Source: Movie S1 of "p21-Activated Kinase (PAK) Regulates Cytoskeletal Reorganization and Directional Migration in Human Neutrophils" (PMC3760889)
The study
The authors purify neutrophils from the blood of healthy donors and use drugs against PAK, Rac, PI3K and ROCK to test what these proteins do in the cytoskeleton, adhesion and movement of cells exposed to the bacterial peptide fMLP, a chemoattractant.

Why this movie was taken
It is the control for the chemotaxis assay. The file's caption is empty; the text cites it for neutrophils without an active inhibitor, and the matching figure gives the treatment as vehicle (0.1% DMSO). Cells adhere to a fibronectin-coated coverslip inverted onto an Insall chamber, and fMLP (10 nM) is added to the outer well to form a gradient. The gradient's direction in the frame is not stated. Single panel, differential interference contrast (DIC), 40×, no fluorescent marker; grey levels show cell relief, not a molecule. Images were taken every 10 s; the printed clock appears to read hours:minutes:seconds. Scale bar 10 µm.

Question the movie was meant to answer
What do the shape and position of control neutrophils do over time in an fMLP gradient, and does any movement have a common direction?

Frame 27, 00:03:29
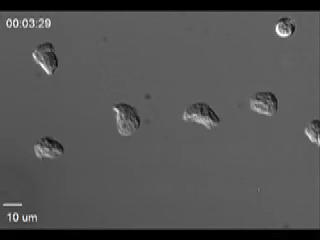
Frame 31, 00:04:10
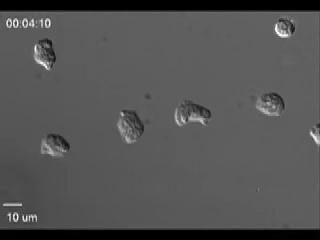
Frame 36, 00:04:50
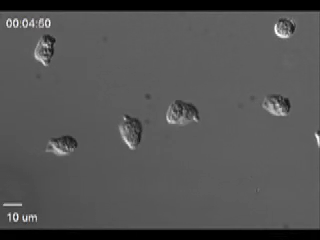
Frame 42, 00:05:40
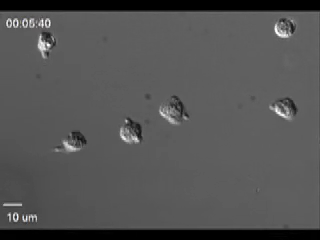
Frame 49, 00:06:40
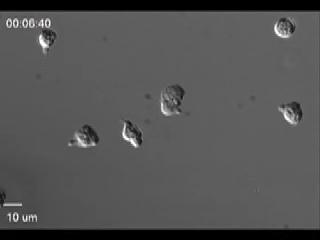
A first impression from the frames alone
Rear knobs form from the remains of a withdrawn limb or drawn-out rear. Three cells gain a compact knob, roughly 2 µm across, at about 4-7 min, each where a larger extension has collapsed: the crescent's right arm (4:30-5:40), the left-centre cell's lost upper lobe (3:19-4:30) and the lower-left cell's square, then forked thin rear (4:10-6:40). In two cells the knob then marks the rear for many minutes while the front turns. A withdrawn extension may thus become the site of the durable rear, giving the cell a memory of where it failed to advance. Uropods rich in RhoA and myosin are known in neutrophils; their origin from a losing limb is my inference. A passive bag of retracted membrane is the main alternative.

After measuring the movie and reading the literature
Rear knobs look like ordinary neutrophil tails
As these human white blood cells start to crawl, a small knob about 2 µm wide appears at the shrinking rear of several of them; in none of the five cells traced did it lie at the edge that had pushed out and withdrawn the most, and in the two cells where it lasted longest it swung round after the front turned, so it looks like an ordinary tail and not a memory of a failed advance.

What could not be tested comes first: DIC shows shape only, so whether the knobs hold myosin, RhoA or just membrane is open, and there is no second control movie.

The knobs are real in all three named cells. The crescent's right tip, the left-centre cell's upper corner and the lower-left cell's square, then forked, tail each narrow to a knob or stalk about 1.5-2.5 µm wide. They move with the cells, unlike fixed dark spots, and duplicate frames were removed. Three more cells show a rear knob or tail.

The proposed meaning, a losing limb turned into lasting rear, needs the knob to sit where an extension had failed. I compared each knob axis with 24 evenly spaced axes in five cells. The knob lay within 45° of the edge that had advanced and withdrawn most in 0 of 5. Its axis ranked high for retraction in 5 of 5 (0.79-1.00) and low for earlier advance (0.21-0.38); in the lower-left and top-left cells that edge had advanced less than 0.5 µm. Against my reading, the combined score for advance followed by withdrawal is a little above chance (mean rank 0.675, p 0.09). With five cells this is inconclusive.

It also needs the knob to fix the rear. In two cells it lasted many minutes, as reported, but travelled about 110° and 80° around the cell while the movement axis turned about 110°. It followed late: 40 s by angle, 20-30 s by turning rate with the knob left out of the centroid. The shift null supports this in the lower-left cell (p<0.001), weakly in the crescent (p 0.10). Other cells gave no usable lag. The left-centre knob thinned to a thread and was gone by frame 70; the upper-right knob went by about 65. The left-centre cell's next rear formed near a process it had withdrawn at frames 50-53, which could suit the limb idea or be chance.

Under PAK inhibition tails are broad and frayed, with one bulb-ended neck; this is one treated movie.

The paper reports uropod differentiation here without discussing knobs in the passages and figures read. The nearest work shows uropod components capping opposite the ruffles before the uropod forms; a myosin-dependent stable rear is also known. Ordinary uropod formation is the likeliest account, with the mechanical picture of a towed, adhering tail inferred. A bias from withdrawn limbs is possible but improbable.

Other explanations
1. A losing limb becomes the durable rear and stores where advance failed (about 12%). For: knob edges in left-centre and crescent had advanced 3.0 and 2.5 µm; mean rank 0.675, p 0.09; left-centre's later bright rear lies within a few pixels, on the substrate, of the tip of the process withdrawn at frames 50-53. Against: knob lies within 45° of the most strongly advanced-then-withdrawn axis in 0 of 5 cells (offsets 50-88°); 2 of 5 have almost no prior advance; 2 knobs are lost; knob lags rather than leads turns in the 2 long tracks.
2. Passive bag of retracted membrane. Concerns contents, so it can be true alongside the main account; about 15%, untested. For: towed, thins to a thread. DIC cannot decide.
3. Adhesion remnant or retraction-fibre tip (likely contributes). For: square and forked stages, faint trailing fibres, stuck tails in Movie S2. Against: knobs travel with the cells.
4. Debris, compression or duplicate-frame artefact (<3%). Against: knobs move with cells while spots stay fixed; duplicates removed.

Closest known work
Nearest: PMC2671458 (opened, passages). Human neutrophils with chemotactic peptide: flotillin caps opposite actin ruffles within 20-40 s, before the uropod forms, possibly marking its future site; P-ERM and CD43 cap only with the formed uropod. Same: uropod arises opposite the front. Differs: fixed cells, markers, no limb history. Left as new here: only the live edge history of five knobs and the 20-40 s lag in two cells, both minor.
PMC8595366 (opened, passages): rear of strongly polarized HL-60 cells resists new input, mainly through myosin II/RhoA; cites directional memory linked to moesin (Prentice-Mott 2016, not opened). Memory there is of established polarity, not a failed limb.
PMC10553818 (opened, passages): competing fronts; passages seen do not say a losing front becomes uropod.
PMC3808352 (opened, passages): RhoA/filamin-A uropod retraction; no knob origin seen.
PMC5863766 (opened, passages): Dictyostelium in attractant, front protrusion first, rear retraction later.
PMC7877599 (abstract only): amoeboid directional memory.

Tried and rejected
My earlier counterexample, that the left-centre cell's withdrawn lower-right process left nothing behind, was checked and dropped: no compact knob formed at once, but the later rear lies on that lower side, so it is ambiguous. Largest-residue knob picking switched between lobes and knobs; continuity tracking replaced it but favours agreement with the rear. Lag: not measurable in left-centre (near-zero speed, knob lost), absent in top left (barely moving), ill-defined in upper right (best 70 s, short track); entering cell best at 80 s, its shift null failed because the track is short. Movie S2 knobs judged by eye, since the automatic score there also marks ruffles. First segmentation printed nothing, replaced in a check. Searches found no paper on knobs from losing limbs; open papers only.

